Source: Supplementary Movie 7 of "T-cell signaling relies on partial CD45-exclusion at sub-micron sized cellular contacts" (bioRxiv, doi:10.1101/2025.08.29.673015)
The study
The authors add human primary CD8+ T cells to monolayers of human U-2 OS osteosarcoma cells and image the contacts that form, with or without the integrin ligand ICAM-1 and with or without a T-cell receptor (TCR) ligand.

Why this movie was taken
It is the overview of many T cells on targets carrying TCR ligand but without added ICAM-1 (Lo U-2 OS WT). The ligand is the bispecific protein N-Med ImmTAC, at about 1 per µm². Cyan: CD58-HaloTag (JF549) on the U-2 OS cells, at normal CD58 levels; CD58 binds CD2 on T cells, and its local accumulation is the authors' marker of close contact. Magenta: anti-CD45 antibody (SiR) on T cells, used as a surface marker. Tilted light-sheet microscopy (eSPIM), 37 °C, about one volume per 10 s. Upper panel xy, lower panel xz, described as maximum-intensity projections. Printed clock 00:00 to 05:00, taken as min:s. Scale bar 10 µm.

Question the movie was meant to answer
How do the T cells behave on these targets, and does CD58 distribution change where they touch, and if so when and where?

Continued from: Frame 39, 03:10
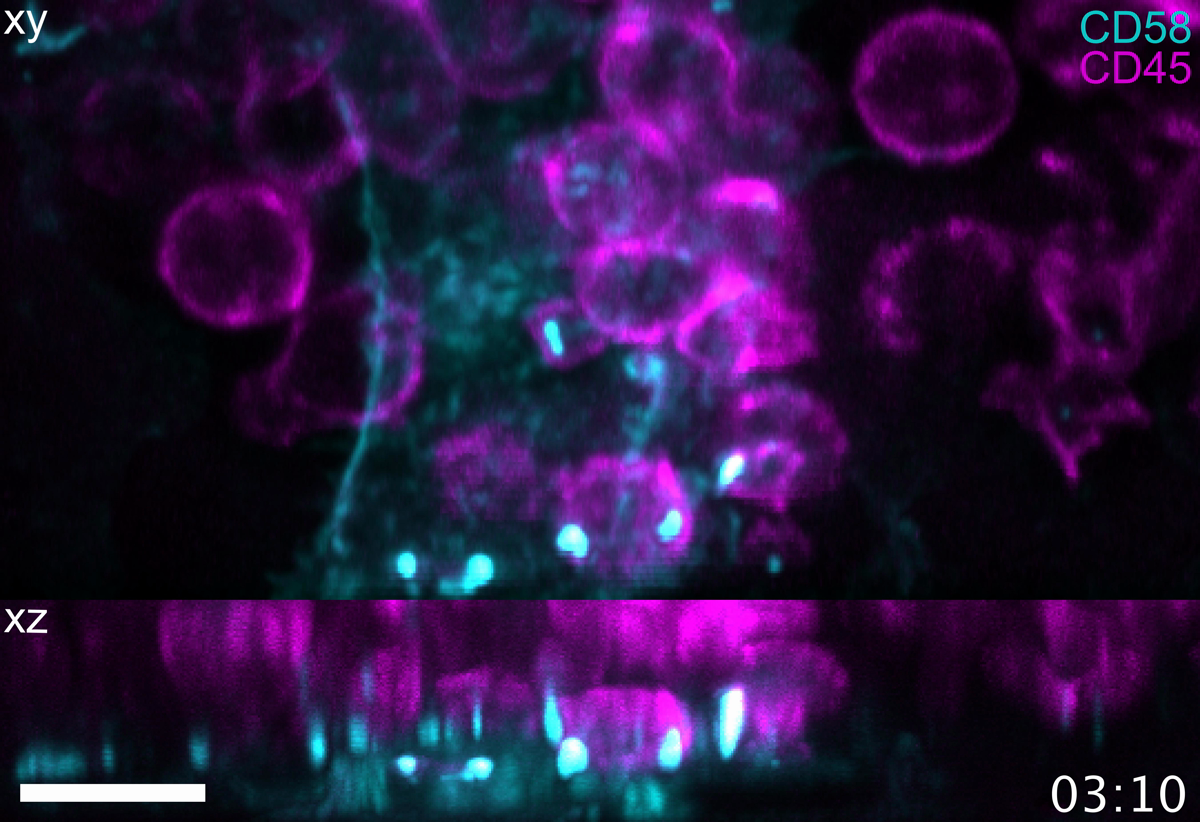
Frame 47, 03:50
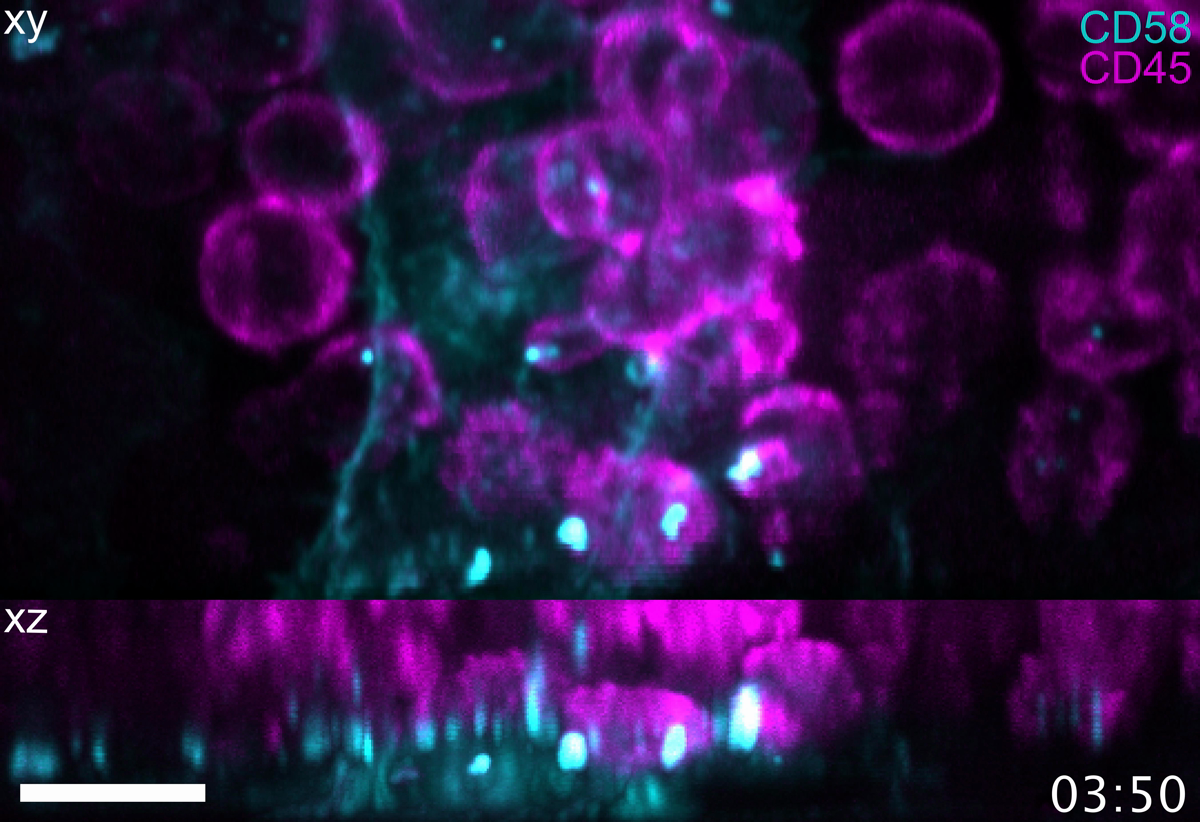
The T cells' attachments to the tumour cell now prove unequal and reversible. Under the second low T cell, one of the two CD58 foci fades almost in place between 03:20 and 03:40, losing its CD45 as well, while its partner survives but shrinks by about a third. CD58 probably disperses as CD2 bonds break, though the T cell may also be slipping out of the imaged volume. By contrast, the first low T cell keeps both foci about 5 µm apart while its body widens from about 7 to 8 µm, past one of them. This fits fixed attachment points with a body that remodels around them.

The central CD58 dot moves to the tip of a CD45-bearing lobe that stretches to about 4.5 µm, and in side view it is a strand roughly 4–5 µm tall, though blur in depth exaggerates height. A tumour-membrane tether under tension would look like this; by 03:50 it dims and shortens. By the fold, the CD58 bar shifts about 1 µm with its T cell, supporting mechanical coupling. The angular T cell rounds into an oval. At the tumour margin a bright CD58 spot appears within the outline of the T cell lying over it, so far in one volume only.

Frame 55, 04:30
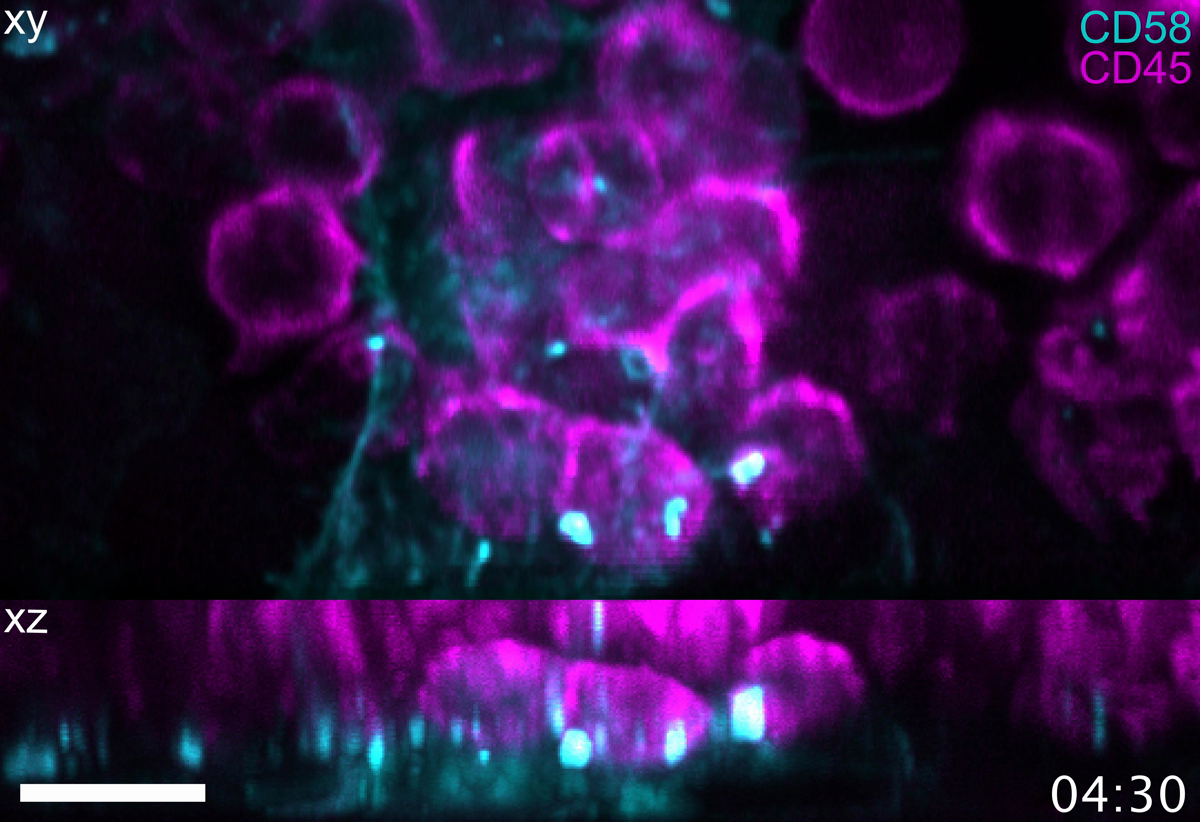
The tumour cell's CD58 stays most concentrated where a T cell holds on. The first low T cell retains both foci about 5 µm apart, while the focus left under the second low T cell shrinks and dims, mostly after 04:10. Bleaching would dim both alike, so CD58 is probably dispersing as that contact fails, though that cell still lies at the volume edge.

The central T cell's lobe withdraws, and its CD58 dot follows by about 1.3 µm before dimming, as expected if a tether is pulled back and then loses CD58. By the fold, the CD58 clump stays at its T cell's edge but rounds up, trailing a faint strand. The tumour-margin spot has persisted in every volume and grown, and CD45-bearing membrane closes in around it, making a real attachment likelier.

A T cell that had shown only a small CD45 patch beside the first low one for over two minutes now expands in place, widening to about 8 µm and pressing against that neighbour, without a bright CD58 focus clearly its own. Spreading or settling further into the volume could both do this. Another T cell sinks into view, still round. A formerly round T cell beside the margin becomes angular, suggesting active probing.

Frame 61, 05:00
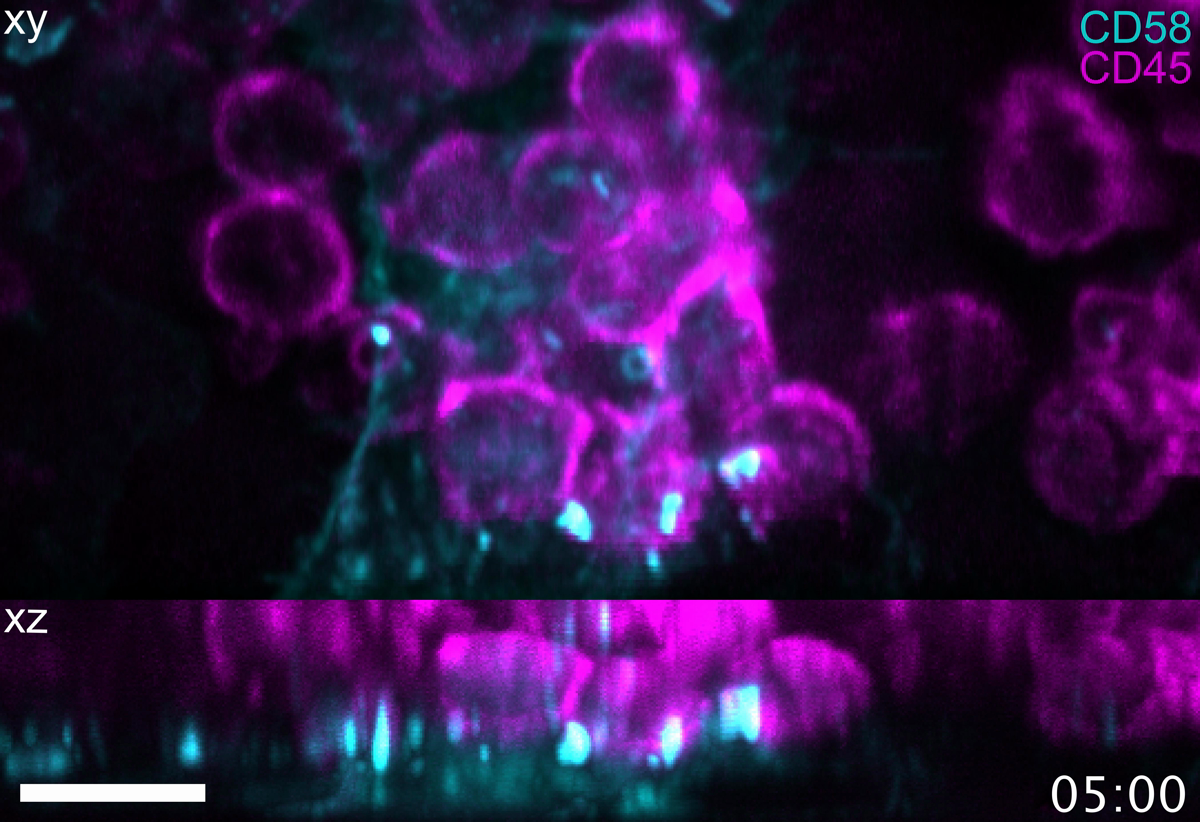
The T cells end the five minutes divided between a few anchored cells and many without a visible CD58 anchor. The first low T cell's upper edge becomes ragged and its body narrows slightly, from about 8 to just over 7 µm, squeezed by its enlarged neighbour, yet its two CD58 foci stay about 5 µm apart. CD2 bonds probably hold these points while actin remodels the body. By the fold, the CD58 clump stretches into two lobes, as expected of membrane pulled by the T cell. The tumour-margin spot brightens further beside a small CD45 ring, strengthening the case for attachment.

Other links fail. Under the second low T cell only a faint CD58 remnant is left. The central T cell's CD58 dot, now free of its lobe, drifts about 1 µm; in side view its lower end clears the tumour surface by 04:50, then it fades abruptly. A tether that breaks would do this, but CD58 dispersing or leaving the volume fits too. A T cell settles into view within 20 s without a clear CD58 focus, and a round one leaves the volume.

Without added ICAM-1, T cells can thus gather CD58 locally and early, but holding is uneven and no broad, uniform synapse forms. Whether these foci reflect TCR signalling is not shown.

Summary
CD8+ T cells search tumour cells by bringing their membranes close enough for the TCR to reach its ligand. CD2 binding to CD58 helps hold this gap, and can trap mobile CD58 from the tumour surface. At 00:00 most T cells were round and crowded above the tumour sheet. By 00:40 several had drifted 5–6 µm, and by 01:00 some extended lobes, probably driven by actin. The T-cell layer rearranged less between volumes late in the movie than early.

Strong CD58 foci appeared beneath a few low-lying T cells. The first began at 00:20 and the second at 00:40. The second grew into a line about 3 µm long and gained a separate focus by 01:50, a span of over 5 µm. It contracted after 02:40; one end faded at 03:20–03:40, the other by 05:00. Between 01:00 and 02:00, a T cell reached the tumour fold as its CD58 sheet became discrete foci. Attachments thus diverged: the first low T cell kept two foci, about 5 µm apart, to 05:00, while others failed. Many T cells kept moving or arriving without a clear focus.

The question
Partly answered. Most T cells stayed rounded and loosely held; a minority probed, spread or held on. CD58 did change where some touched: foci formed under low T cells from 00:20, one contact widened by 01:50–02:00, and contacts became compact or failed thereafter (compare 01:00, 02:00, 03:50 and 05:00). A margin spot, first seen at 03:50 under a T cell that had docked there since 00:50, roughly doubled in signal by 05:00.

No broad, uniform synapse was visible. In the companion movie with the same TCR ligand plus ICAM-1, most T cells carry many CD58 foci by 01:00 (about 80 in the field at the end, against about 10 here). The companion without either ligand also shows a few cells with foci, so foci alone do not report TCR recognition. Each is one field and display scaling may differ. On model bilayers, CD2 rather than LFA-1 stabilised early close contacts, and ICAM-1 mattered mainly for spreading after recognition (PMC10036606). The larger difference between these two fields suggests ICAM-1 counts for more on real cells.

Folds and protrusions also brighten CD58, projections hide separation in depth, and the best contacts lie at the volume edge. The movie does not show CD2 binding or TCR signalling.

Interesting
1. Tumour membrane seems to be pulled by T cells. The upright fold, continuous at 01:00, is replaced by foci at 02:00, and the central CD58 dot of 00:40 becomes a strand over 4 µm tall by 03:20, then parts from the surface and fades after 04:50. CD58 brightness could partly report gathered membrane. Moderate confidence; blur in depth exaggerates height. Test: co-image a general membrane dye and a CD58 mutant that cannot bind CD2, with actin inhibition.

2. The first low T cell's paired foci keep their spacing while its body widens by 03:50 and narrows slightly by 05:00. They may be anchors separated from body shape. Moderate confidence that they persist, low that they bear load. Test: label CD2 and T-cell actin, block CD2 mid-contact, and measure traction.

3. Small CD58 spots lie within T-cell outlines beyond the bright tumour sheet (03:50, 05:00), and at 04:30 one lies over an upper T cell, apparently 6–7 µm above the sheet. T cells may have taken tumour membrane, as CD8+ T cells do from melanoma cells (trogocytosis; PMC4324967), but tall protrusions, vesicles or a dim tumour cell below fit too. Low confidence. Test: track T cells after detachment for CD58-HaloTag and a second tumour-membrane marker.

